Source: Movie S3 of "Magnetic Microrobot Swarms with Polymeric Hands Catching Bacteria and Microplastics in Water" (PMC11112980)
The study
The authors coat superparamagnetic beads (about 2.8 µm across) with a positively charged polymer, drive them in water with magnetic coils around a microscope, and test how they move and how they interact with bacteria and plastic particles.

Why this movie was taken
It belongs to the bacteria experiments. Coated beads were mixed with free-swimming Pseudomonas aeruginosa (strain CCM 3955) in water. In the described protocol, a transversal rotating magnetic field (5 mT, 10 Hz) is applied for 30 min while the imposed travel direction in the xy plane is changed continuously. The paper calls groups of beads joined in rows "planes"; single beads may also be present. Single panel, greyscale optical microscopy; no stain or fluorescent marker is mentioned. Scale bar 10 µm. The methods give 20 frames per second for motion recordings; no clock is printed, and playback speed, bead concentration and the point within the treatment are not stated.

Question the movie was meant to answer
How do the beads and bead groups move under the field, and what, if anything, happens between them and the bacteria?

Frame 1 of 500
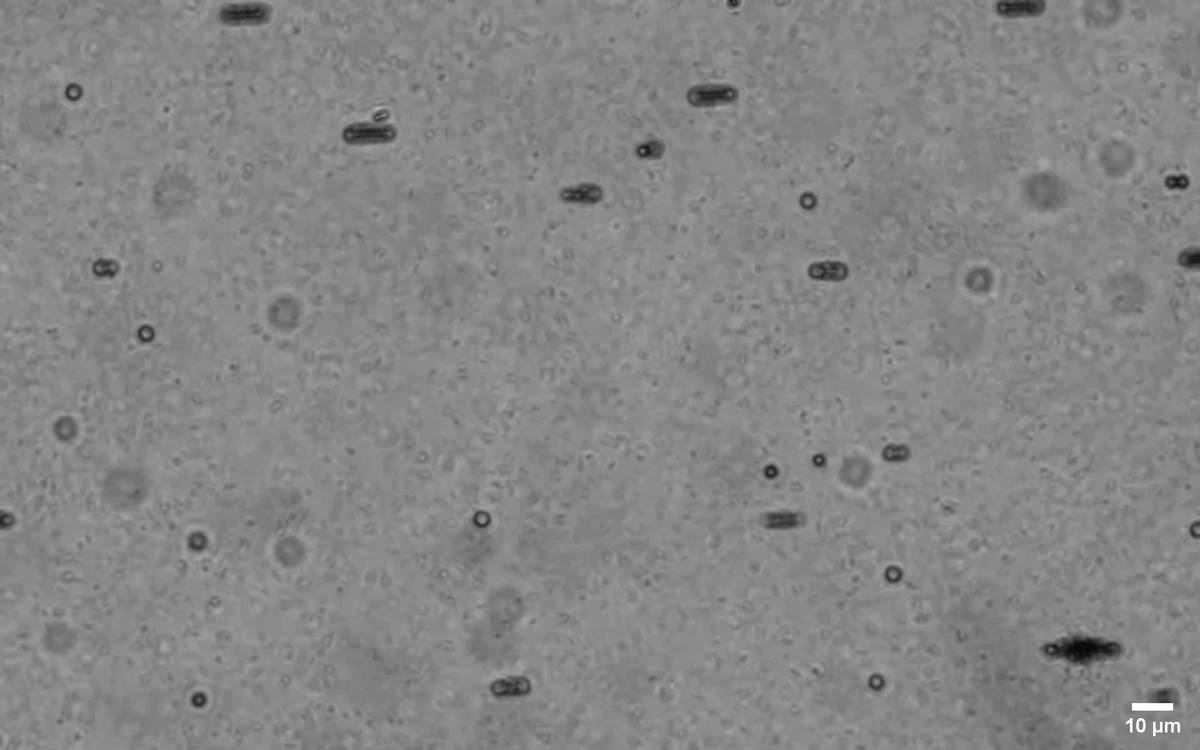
Two players share this water: *Pseudomonas aeruginosa*, a rod roughly 0.5-0.8 by 1.5-3 µm that swims with a single polar flagellum, and superparamagnetic beads coated with a cationic polymer. The bacterium's outer surface carries lipopolysaccharide rich in phosphate and carboxylate groups, so it is normally net negative and should stick electrostatically to a bead that comes close enough. A magnetic field induces dipoles in the beads, which attract one another and assemble. A rotating field then spins the assemblies, and near a surface that spin can become rolling. The experiment asks whether such moving collectors meet and hold swimming cells, using either the beads' travel or the cells' own swimming to bring them together.

At this moment the beads are already partly assembled: singles coexist with pairs and compact groups about 6-13 µm long, and one larger, irregular aggregate. The groups share one long-axis direction, which suggests a field is already acting, though one frame cannot show rotation or travel. Blurred discs are probably beads at other depths. The fine specks throughout the water are probably bacteria, many out of focus and too small to identify individually without a stain. A small elongated body lies beside one group, but contact and attachment cannot yet be distinguished, so capture remains unproven.

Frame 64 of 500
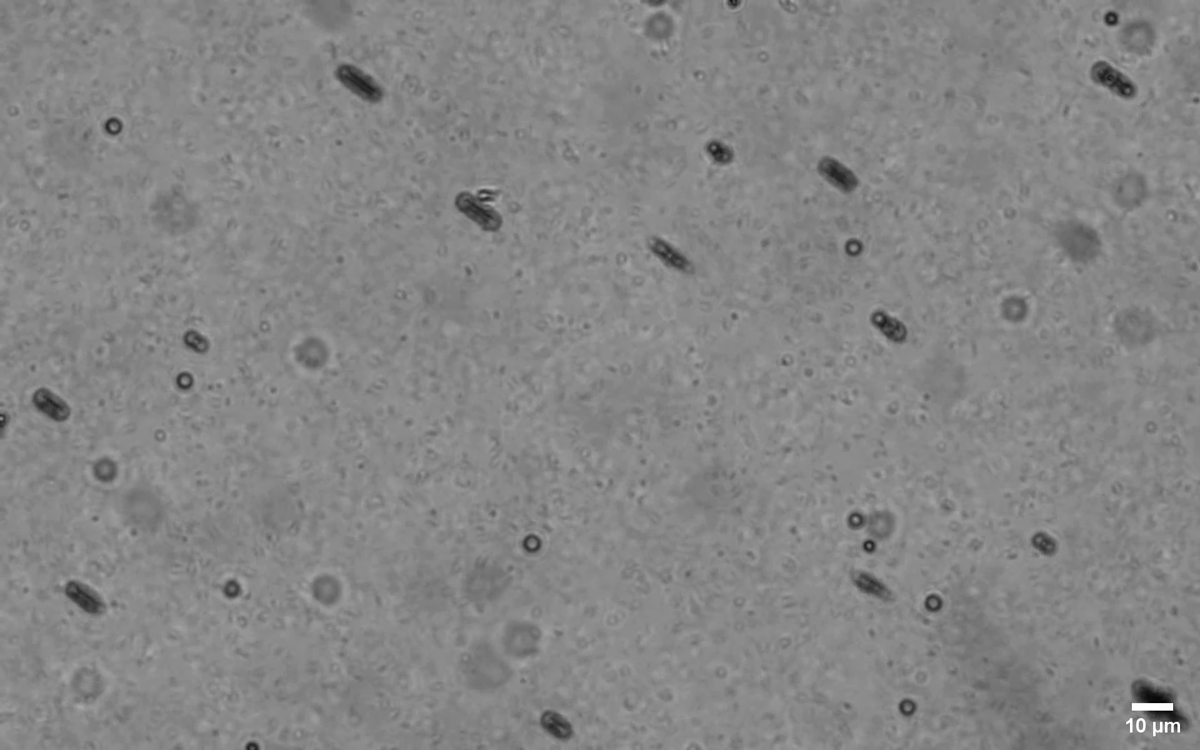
The bead groups are being steered together: they travel roughly along their long axes, first sideways, then turning steeply by about 60° and easing back to a shallower diagonal course. This fits a rotating field whose rolling direction is being changed. The groups are probably upright planes seen edge-on, and their fluctuating apparent length fits end-over-end rotation, with the rotation itself undersampled here. Many groups cover about 20-36 µm, about 0.4 µm per frame, against roughly half that for in-focus singles. In similar beads larger wheels roll faster (PMC4725760), which probably contributes here.

The water is moving too. The bacteria-sized specks drift about 0.2 µm per frame along the groups' course and turn when the groups turn, so the rolling assemblies probably drag the fluid and the cells in it. Most singles advance little faster than these specks and may be largely carried.

The small body beside one group keeps company with it for about 30 µm and through its turns, changing position around it. This strengthens the case for attachment, although entrainment in the group's flow remains possible. At about 4-5 µm it could be one long cell, several cells or debris. The surrounding specks show no clear thinning.

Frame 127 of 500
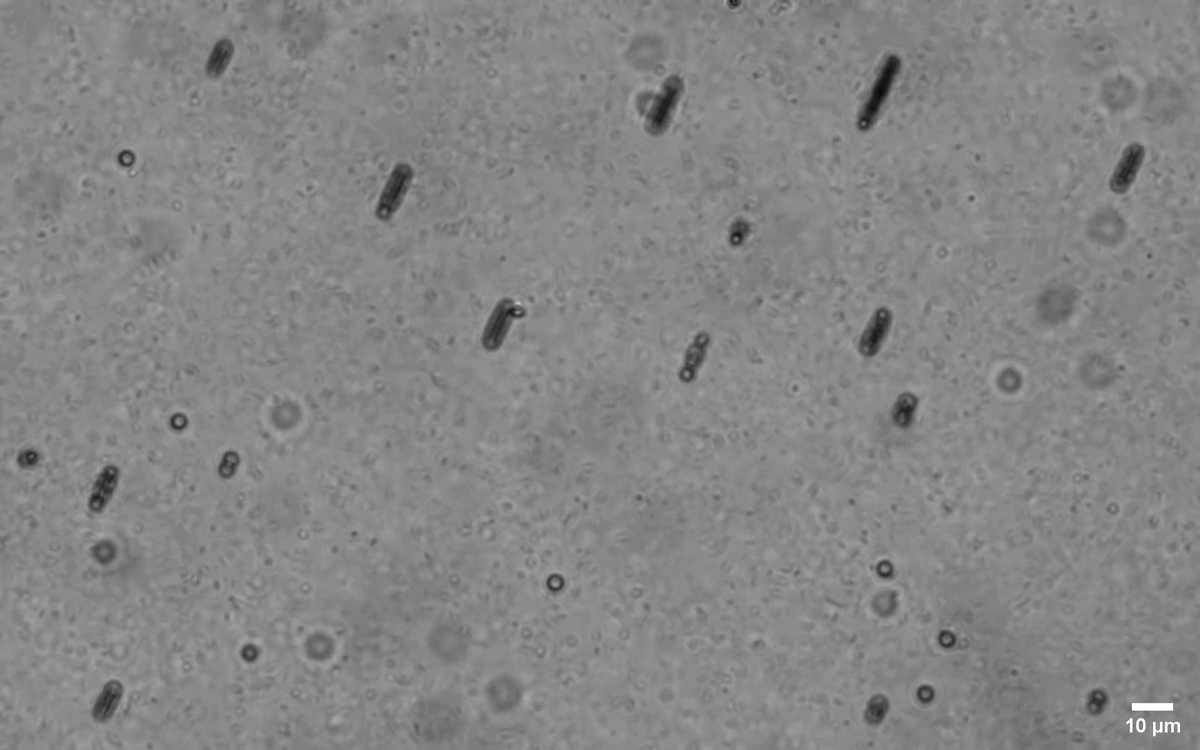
The field turns the bead groups smoothly through about 80°, and each keeps travelling roughly along its new long axis: the rolling direction is being re-steered without breaking up the planes. Most groups cover about 20-30 µm and most singles about 9-14 µm. One row changes from a clear line of four beads to a compact shape and back, as end-over-end rotation would produce.

The beads also gather two singles, both at around frame 100. One group overtakes a single and absorbs it at its leading tip; another group is touched at its rear by a small dark single, which then travels as its end bead. Dipolar attraction is the likely cause. A third single passes close to a group and stays free.

The bacteria-sized specks turn with the field as well. Close to a group they drift about 0.4 µm per frame, beyond about 40 µm only about 0.2, so the rolling planes themselves stir the water and carry its cells along. The count of specks shows no clear depletion.

The small body has now followed its group for roughly 60 µm, appearing alternately near opposite ends. Being carried on the rim of a rotating plane explains this well, but so would circulating in that stirred flow; its bacterial identity remains unproven.

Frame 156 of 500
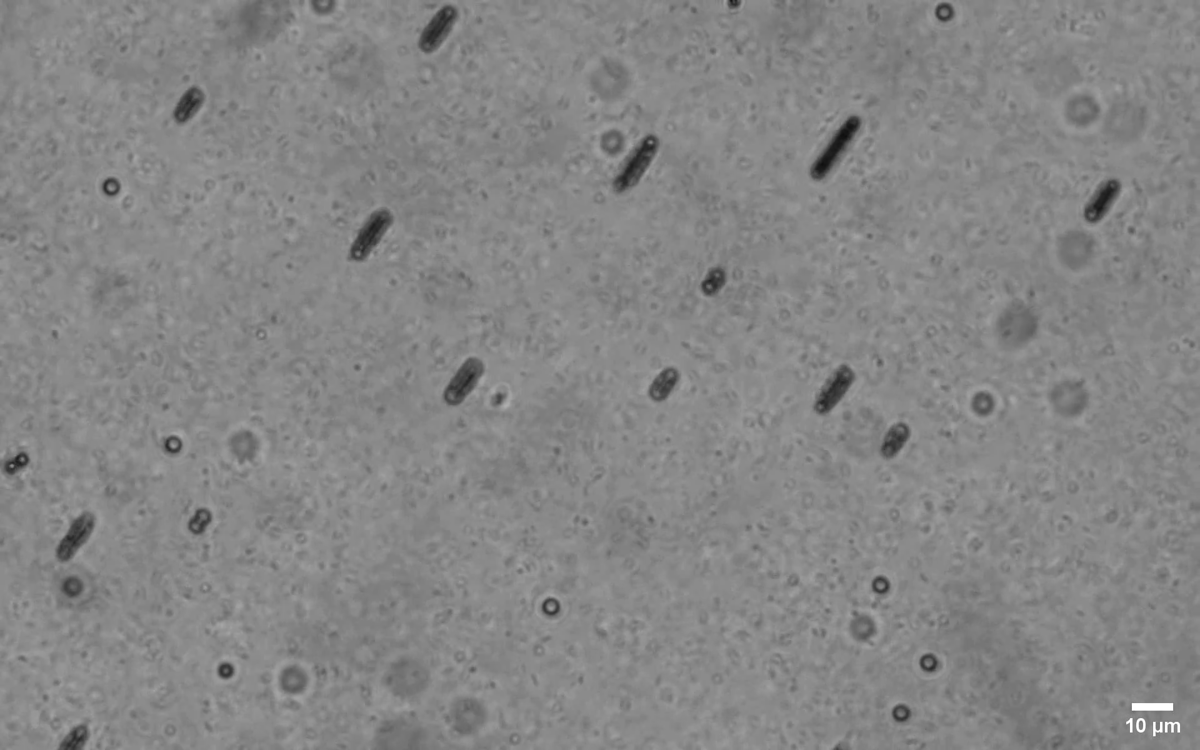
The bead groups keep rolling as the field turns their long axes by roughly 10° toward a shallower course, but the small body is now left behind. It is still at its group's rear end early in the interval, then separates, slows almost to a stop and ends up beyond the group's edge. At this scale nothing coasts. The body now lags even the bacteria-sized specks, which drift about 0.28 µm per frame along the groups' course, so it has probably sunk toward the slower water near the surface; it is evidently not being rolled by the field as the beads are. This weakens the earlier case for firm attachment: the contact was either reversible, peeled off by shear, or only hydrodynamic entrainment. Its identity as a bacterium remains unproven.

The largest group covers about 17 µm, others mostly 10-15 µm, most in-focus singles 4-8 µm and several blurred beads 8-13 µm. The specks cover about 8 µm on the same course, so water dragged along by the planes accounts for much of the slower beads' travel. The specks show no clear thinning.

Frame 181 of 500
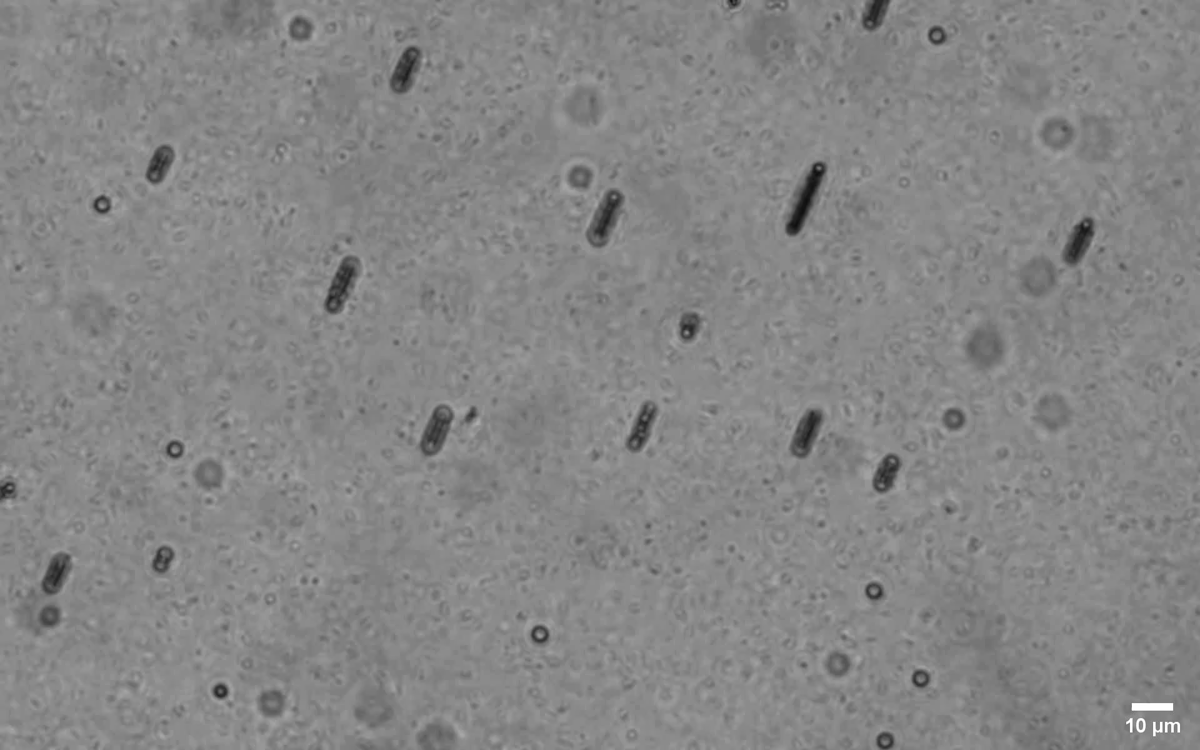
The field steers the bead groups back toward a steeper course, turning their long axes by about 10°, and most cover about 10-16 µm along them without breaking up. One row alternates between a compact shape and a clear line of four beads, again fitting end-over-end rotation.

The small body, still unattached, starts moving again. It covers about 8 µm, mostly in the second half, while its former group passes. The gap between them narrows from roughly 6 to 3 µm as the body falls behind the group's rear flank and its outline lengthens, probably by turning. It could be drawn in by the rolling group's flow, but its course is shallower than the groups' and resembles that of the blurred beads, so background drift explains it as well. Swimming cannot be excluded, and neither recapture nor contact is visible.

Those blurred beads cover about 8-12 µm, while in-focus singles cover only about 1-8 µm; slower flow or friction near the surface may hold the singles back. The bacteria-sized specks show no clear depletion.

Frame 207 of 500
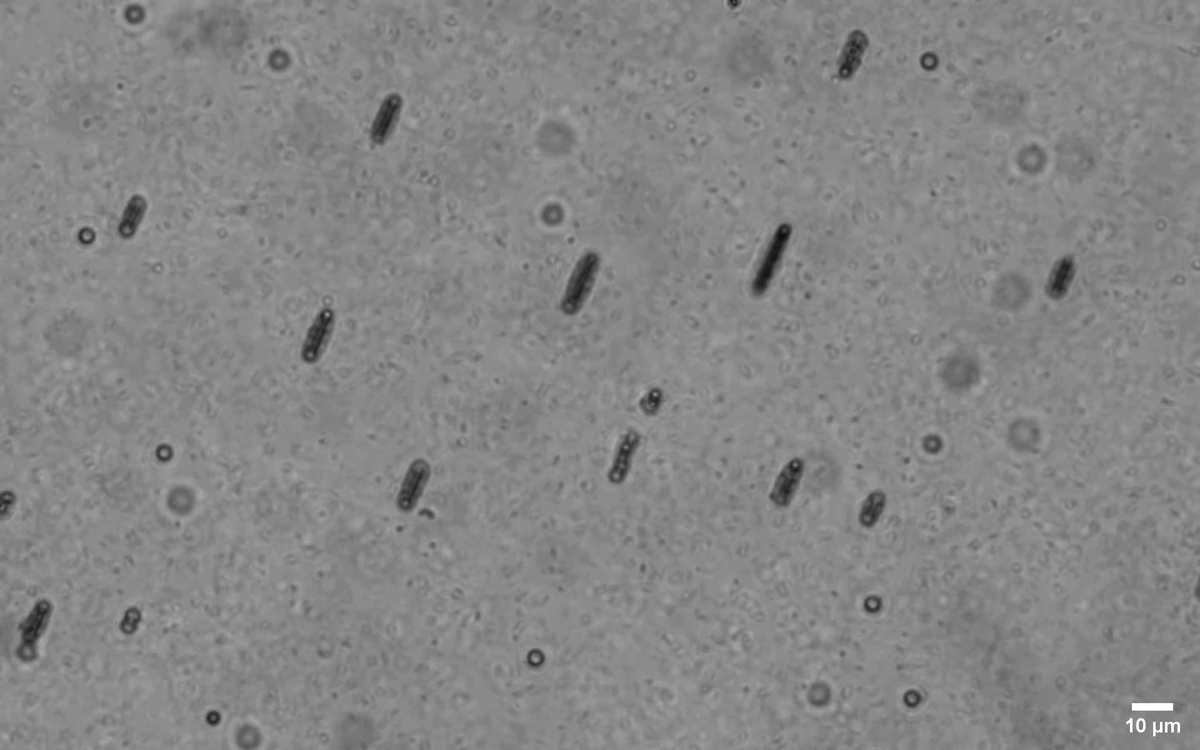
The small body is drawn back into its group's neighbourhood, then overtakes it. It covers about 26 µm while the group covers 14-15, slipping along the group's flank from rear to front and turning crosswise near the leading tip. Simple drift no longer explains this: nearby blurred beads move only about 7-11 µm, and the specks about 7. A rolling plane drives the fluid beside and above it forward, so the body is probably circulating in that flow, which also fits its earlier switching between ends. Firm attachment is not shown.

Actual swimming looks different. A short rod-like speck crosses the water beside this group in a nearly straight line, against the groups' course, covering about 17 µm in eight frames (roughly 40 µm/s at 20 frames per second). Other specks leave straight tracks in several directions. These are probably *P. aeruginosa*, motile and not simply swept along, although most specks do drift with the planes.

The field holds the groups' long axes nearly constant, and rolling again makes encounters. One group reaches a single bead, which now sits at its front tip, probably held by dipolar attraction. A small cluster covers about 20 µm and closes to within a few micrometres of a four-bead row that covers only 9. My earlier rule that larger assemblies roll faster is therefore too simple.

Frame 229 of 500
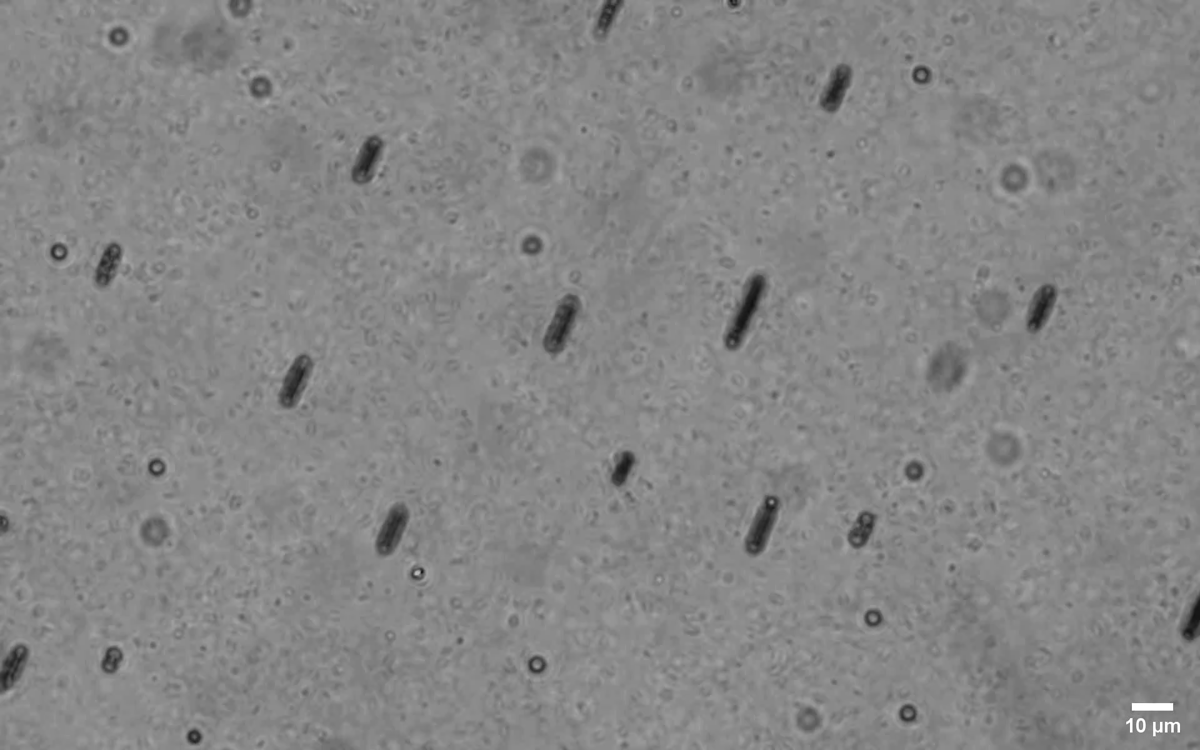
Dipolar attraction completes the assembly set up earlier: the small cluster, approaching from behind, reaches the slower four-bead row and the two become one rotating group. By mid-interval they form a single beaded line about 16 µm long. The line then shortens, lengthens and ends compact at about 9 µm, as expected if the joined beads turn end over end together. The merged group advances only about 2 µm in the second half, while a nearby group covers roughly 5, so adding beads does not make it faster. Probably its height or friction at the surface limits it.

The small body pulls away instead of circling back. It covers about 15 µm on a steeper course than its group, which covers 12, and the gap widens. Its outline shrinks from a rod to a small ring, which suggests a rod tipping end-on in shear, though a focus change could contribute. Flow ahead of the group or swimming could drive it; attachment is not supported here. The bacteria-sized specks show no clear thinning.

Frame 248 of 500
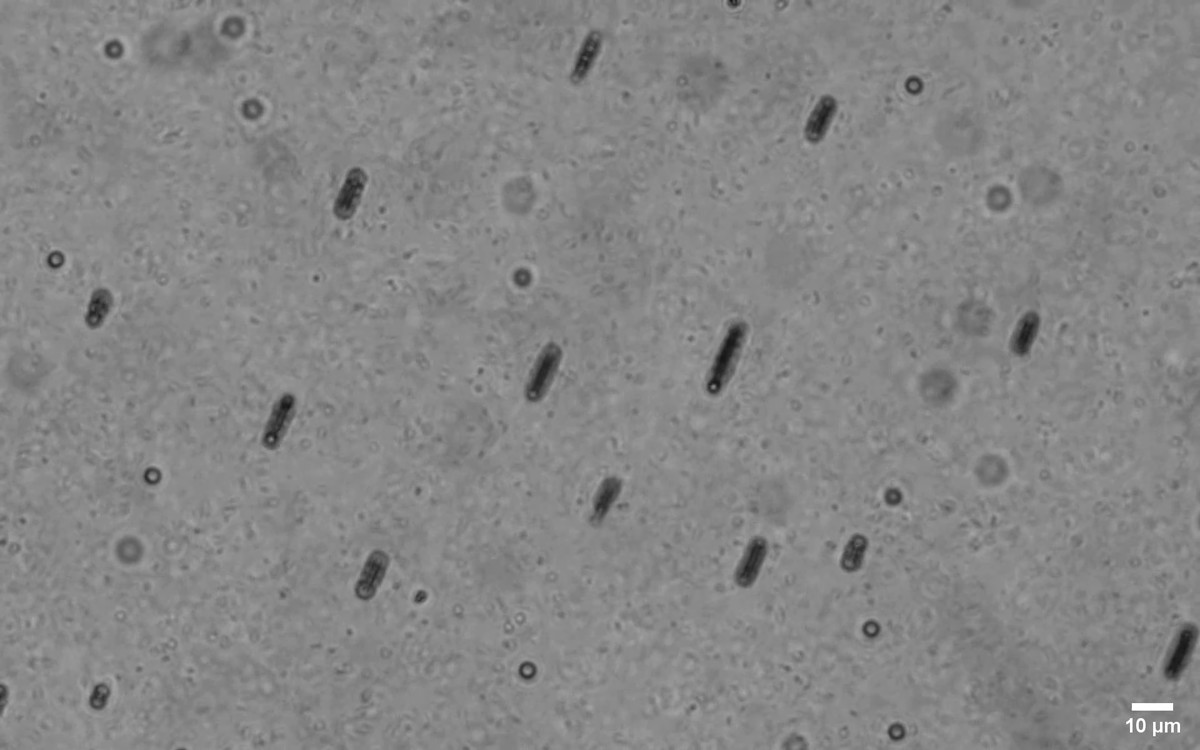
Rolling resumes in the merged group: it advances about 9 µm, within the 6-13 µm range of the other groups, while its length keeps fluctuating between about 9 and 12 µm without shedding beads. Its slow spell after joining was therefore probably temporary, perhaps while the beads rearranged into one rotating plane, and I read too much into it. The field holds all the long axes nearly constant.

The small body is overtaken. It covers about 6 µm, mostly in the first half, then almost stops, while its former group covers about 12 and draws level, with the sideways gap widening to about 13 µm. A coated plane evidently does not hold this body. Sustained swimming is unlikely; leaving the group's flow, perhaps closer to the surface, fits better, and its change from bright-centred ring to dark spot could reflect a depth change or tumbling.

A few bacteria-sized specks appear beside the merged group, but none can be followed as attached, and the background specks show no clear thinning.

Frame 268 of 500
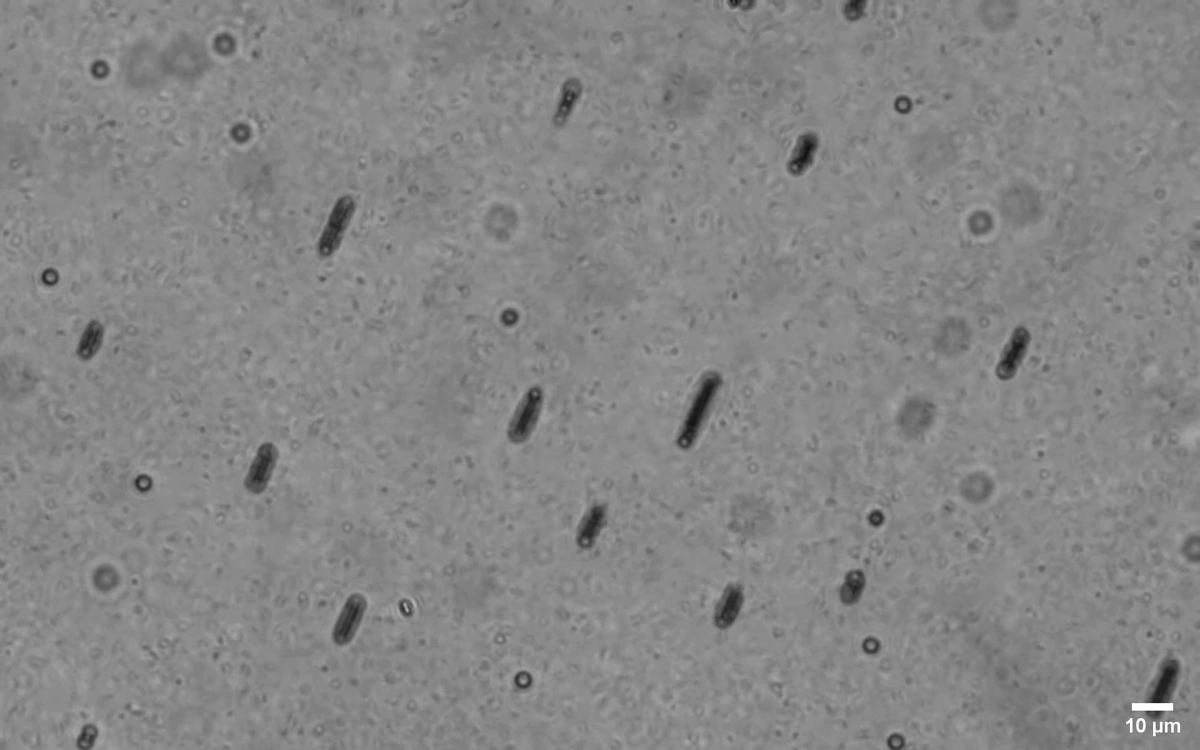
The bead planes roll past the small body without recapturing it. Its former group covers about 12 µm while the body drifts about 4 µm, so the group goes from level to ahead, with the two still 13-14 µm apart. The body's slow, steady course is shallower than that of the bacteria-sized specks, which drift about 5-6 µm along the groups' direction. Water is being dragged along even this far from a plane, so the body probably sits lower, closer to the surface, where that flow is weaker. Its outline switches early from a dark spot to a bright-centred oval about 4 µm long, whose axis then turns while the field holds the groups' axes nearly constant. This fits a non-magnetic, rod-like particle tumbling or changing height; it could be a bacterium, but its identity is still unproven.

Most groups cover about 6-12 µm and the longest about 14 µm. A bright-centred bead at the longest group's tips shows at the front, then the rear, then the front again, as end-over-end turning predicts. One single covers 10 µm, nearly matching the group ahead, so size alone does not set speed. I see no new joining, attachment or clear thinning of bacteria-sized specks.

